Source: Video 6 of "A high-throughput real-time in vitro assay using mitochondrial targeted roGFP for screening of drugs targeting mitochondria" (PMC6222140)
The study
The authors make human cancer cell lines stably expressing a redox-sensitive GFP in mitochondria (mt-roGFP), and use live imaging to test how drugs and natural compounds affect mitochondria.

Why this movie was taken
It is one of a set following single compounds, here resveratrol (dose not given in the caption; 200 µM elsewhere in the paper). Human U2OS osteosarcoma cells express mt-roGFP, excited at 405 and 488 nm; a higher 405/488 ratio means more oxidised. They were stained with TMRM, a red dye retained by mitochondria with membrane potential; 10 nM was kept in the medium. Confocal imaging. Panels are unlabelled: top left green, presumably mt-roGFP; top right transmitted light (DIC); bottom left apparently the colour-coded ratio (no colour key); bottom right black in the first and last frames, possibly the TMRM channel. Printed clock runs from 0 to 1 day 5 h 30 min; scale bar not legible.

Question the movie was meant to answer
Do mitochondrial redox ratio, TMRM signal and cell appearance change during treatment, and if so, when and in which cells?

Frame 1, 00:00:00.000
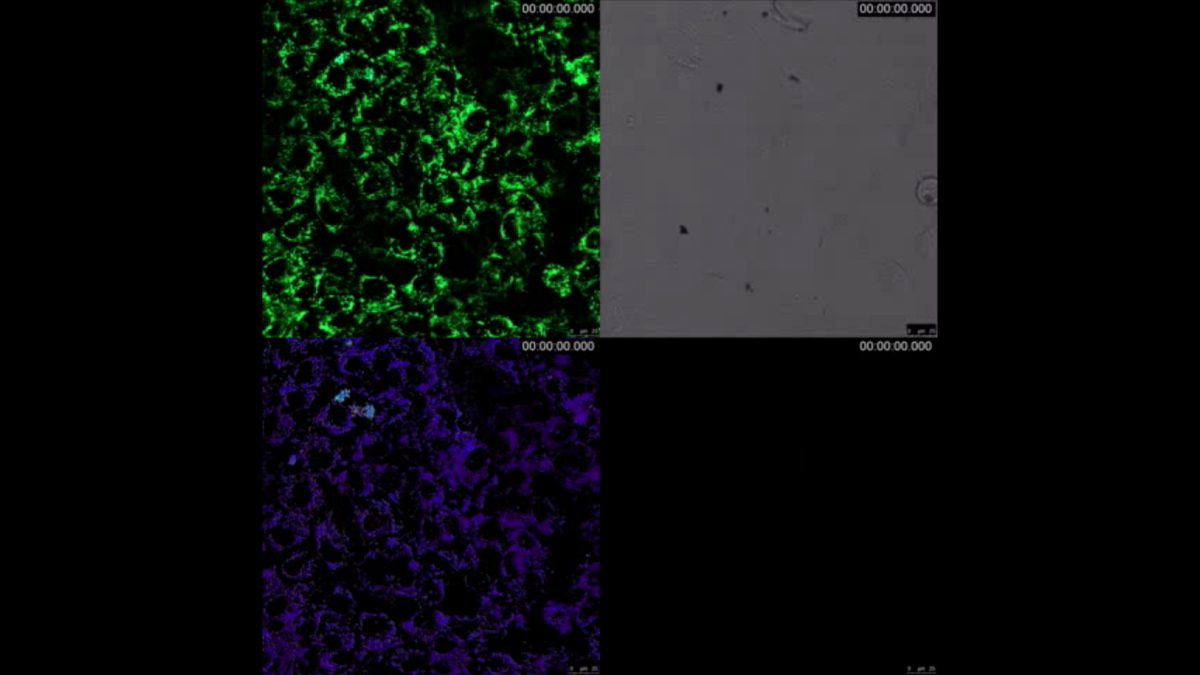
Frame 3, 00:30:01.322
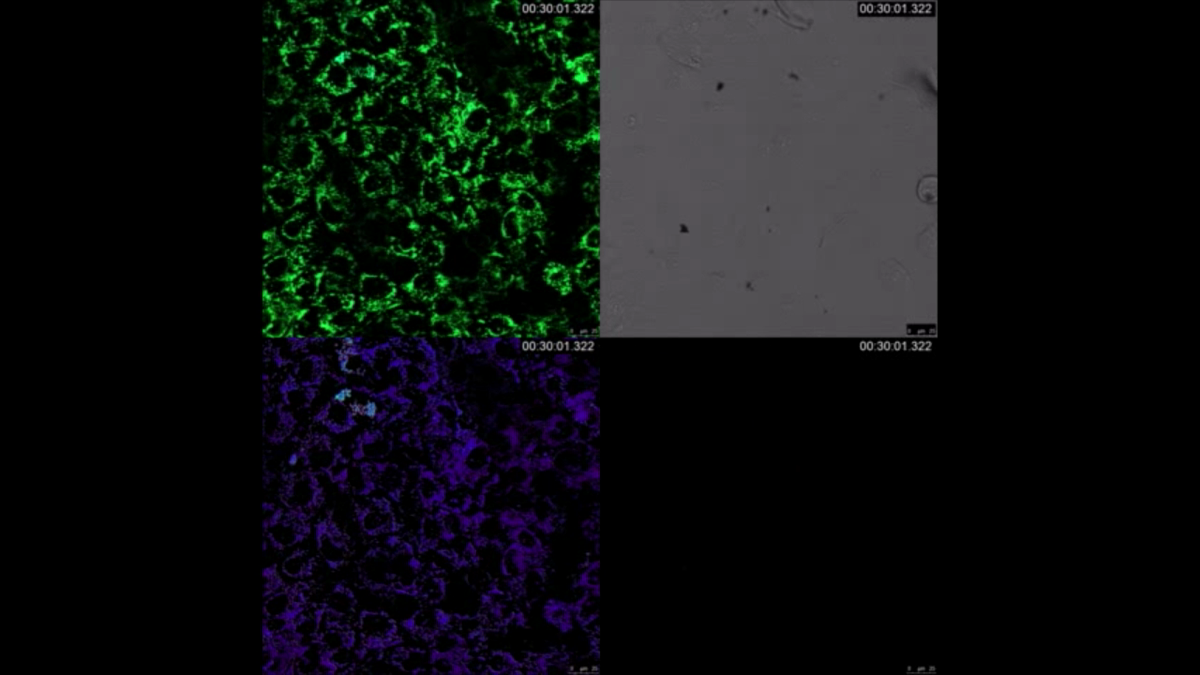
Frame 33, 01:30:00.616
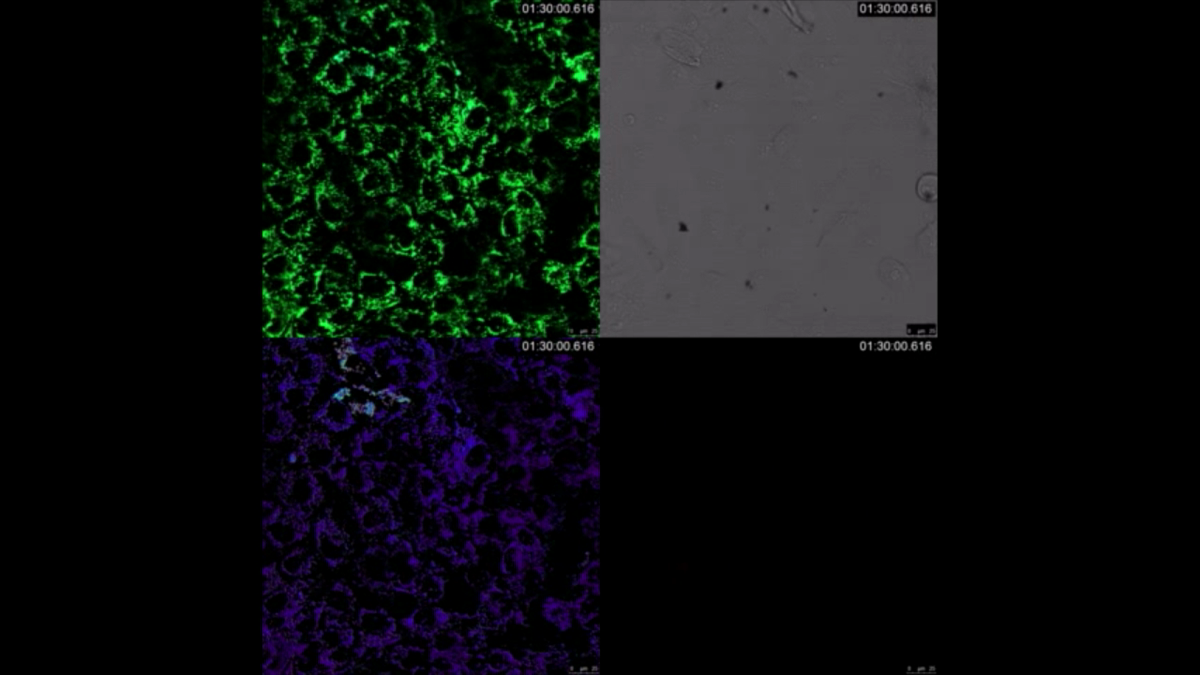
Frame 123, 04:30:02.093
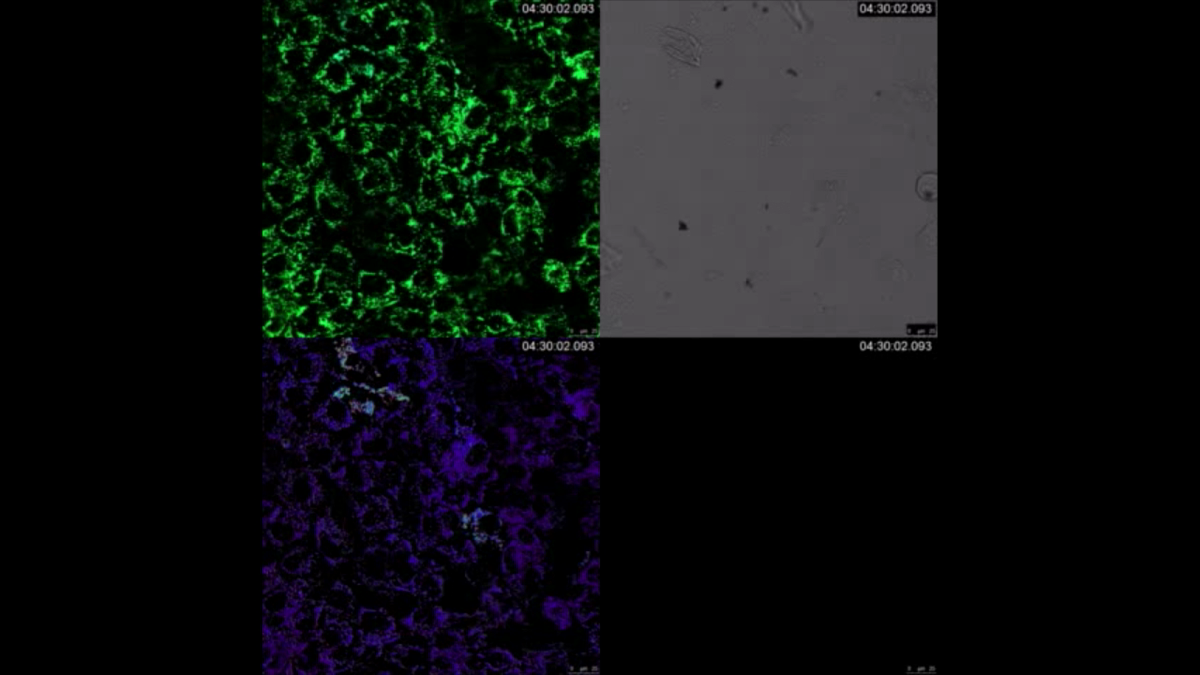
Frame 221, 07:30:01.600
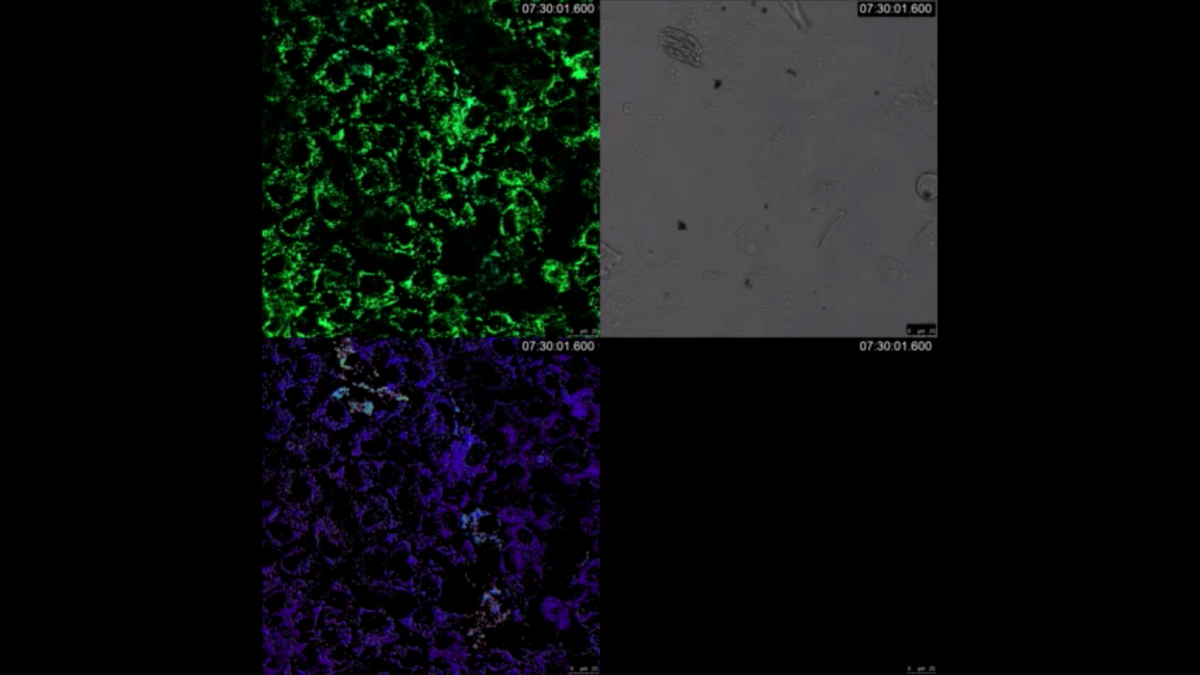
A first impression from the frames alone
Late redox switches fill the gap between early ones, leaving an almost continuous corridor of affected cells. Frames: the early high-ratio sites (first patch, then the second and third cells) are well separated. Most later sites then appear in or beside the space between them: granules next to the first patch at about 16 h 30 min, the hazy cell from 17 h, the bead chain by 22 h 30 min, and the fourth cell beside the second. One late site is remote. The notes favour independent thresholds, but this geometry also fits a bystander effect. Inference: a diffusing oxidant, gap-junction coupling, locally concentrated compound, or a group of related vulnerable cells. There is no smooth wave, and the number of sites is small.

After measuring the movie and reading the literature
Late oxidised cells loosely line up with early ones
In one resveratrol-treated cell sheet, four sites whose mitochondria abruptly change redox colour late tend to lie near those that changed early, but the link weakens when less distinct sites are counted and is not clearly seen in three movies of other drugs, so spread from cell to cell is not shown.

What could not be tested comes first. There is no untreated movie, no second resveratrol field, no blocker, no lineage, and the TMRM panel is black. Supplementary Fig. 7 could not be opened. Any statement about cause is therefore inference.

The movie shows a crowded sheet of U2OS cells that hardly move (green correlation 0.84 between about 3 h and the end). Over a slow field-wide rise of the redox index, a few sites switch sharply. The reader's times hold at 4 of 4 named late sites: granules and fourth cell about 16 h, hazy cell 17-19.5 h, bead chain about 22 h, after early switches at 0-1, 1.5 and 4.5 h. They make a loose diagonal band. It is not continuous: the bright central cell never switches, and the bead chain had already been raised from 4.5 to 14 h.

Is the alignment more than chance? For the four named objects, modestly (50.6 against 95.9 px, p=0.019). With two less distinct remote sites, p=0.12. A tile test that respects clustering gives p=0.04, or 0.21 with a later split. A line through early sites does better (p=0.001-0.025) but was suggested by the same data. Clear repeats: 0 of 3 other-drug movies; EGCG is a partial match, with a regional difference present at the start.

Bystander spread predicts a halo. Gain does fall with distance from early sites, but rotated early patterns do nearly as well (p=0.19-0.43). Starting value predicts crossing time better than distance does. I lean to patchy vulnerability or local exposure. Shared sister-cell fate without proximity effects is known; real gap-junction spread gives a graded halo.

Transmitted light adds a lead. An opaque sheaf grows over the first patch and a needle between the second, third and fourth cells. High-ratio pixels lie nearer darkened objects than expected (p=0.02), but late pixels alone are not significant (p=0.058, and p=0.16 for DIC change), and about 15 of 22 darkened objects are away from named sites. Darkening trails the ratio rise by 2.5-4.5 h in 4 of 6 sites; 2 do not support this. The bodies could be compound crystals, as in glabridin, or dying-cell material.

The paper reports none of this in the passages and figures read. The geometry is partly real, its cause unknown, and bystander oxidation itself is already known.

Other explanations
1. Bystander spread by oxidant or gap junctions, about 13%. For: p=0.019 for 4 late objects, line p=0.001 (post hoc), gain falls with distance. Against: p=0.12 with both remote sites, no halo beyond rotated patterns, 1 unswitched cell in the band, 0 of 3 clear repeats.
2. Chance plus selection of a pattern from four late objects, about 24%. For: significance depends on threshold, split time and remote sites. Against: several of the sharp-switch tests are below 0.05.
3. Related sister cells failing together (inside patchy vulnerability). For: known under cisplatin. Against: lineage not visible; switches hours apart.
4. Optical or display artefact, about 8%. For: green falls about 30% field-wide; in the second and fourth cells green drops (61 to 34; 66 to 28) while blue is roughly flat (15 to 16; 13 to 10), so reciprocal oxidation is not shown there. Against: granules are reciprocal (green 53 to 38, blue 13 to 17), and switches are local and step-like.

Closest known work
Nearest for the claim, PMC3402439 (opened): a light-induced local oxidative insult spreads through gap junctions between endothelial cells for hours over hundreds of microns. Same: neighbours oxidise over hours. Different: imposed insult, graded halo and blocker tests, none available here.
PMC5680572 (opened), PMC5292780 (abstract opening): bystander ROS and Ca2+ in retinal pigment epithelium; different cells and trigger.
PMC11947162 and PMC6829494 (abstract openings): ferroptosis spread by membrane contact; photosensitiser bystander death.
PMC6299096 (opened): sister cells share fate under cisplatin, not explained by proximity.
PMC12143567 (opened): glabridin, a poorly soluble plant compound, forms growing needle crystals and these raise cytotoxicity. Here crystal identity is unproven.
Left as new: only an uncontrolled single-field example of clustered mitochondrial redox steps in U2OS cells under resveratrol.

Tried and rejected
Smooth-threshold switch times on 102 pseudo-cells: dominated by field-wide steps and starting value. Strong-colour tile test: small p values, not relied on because several 'late' tiles were parts of early cells. Regression of gain on distance (t=-5.4; -4.5 without switch sites): rotated early patterns gave comparable values. TMRM panel unusable. The dark bodies as single cause: not supported at later sites, where darkening trails in 4 of 6.

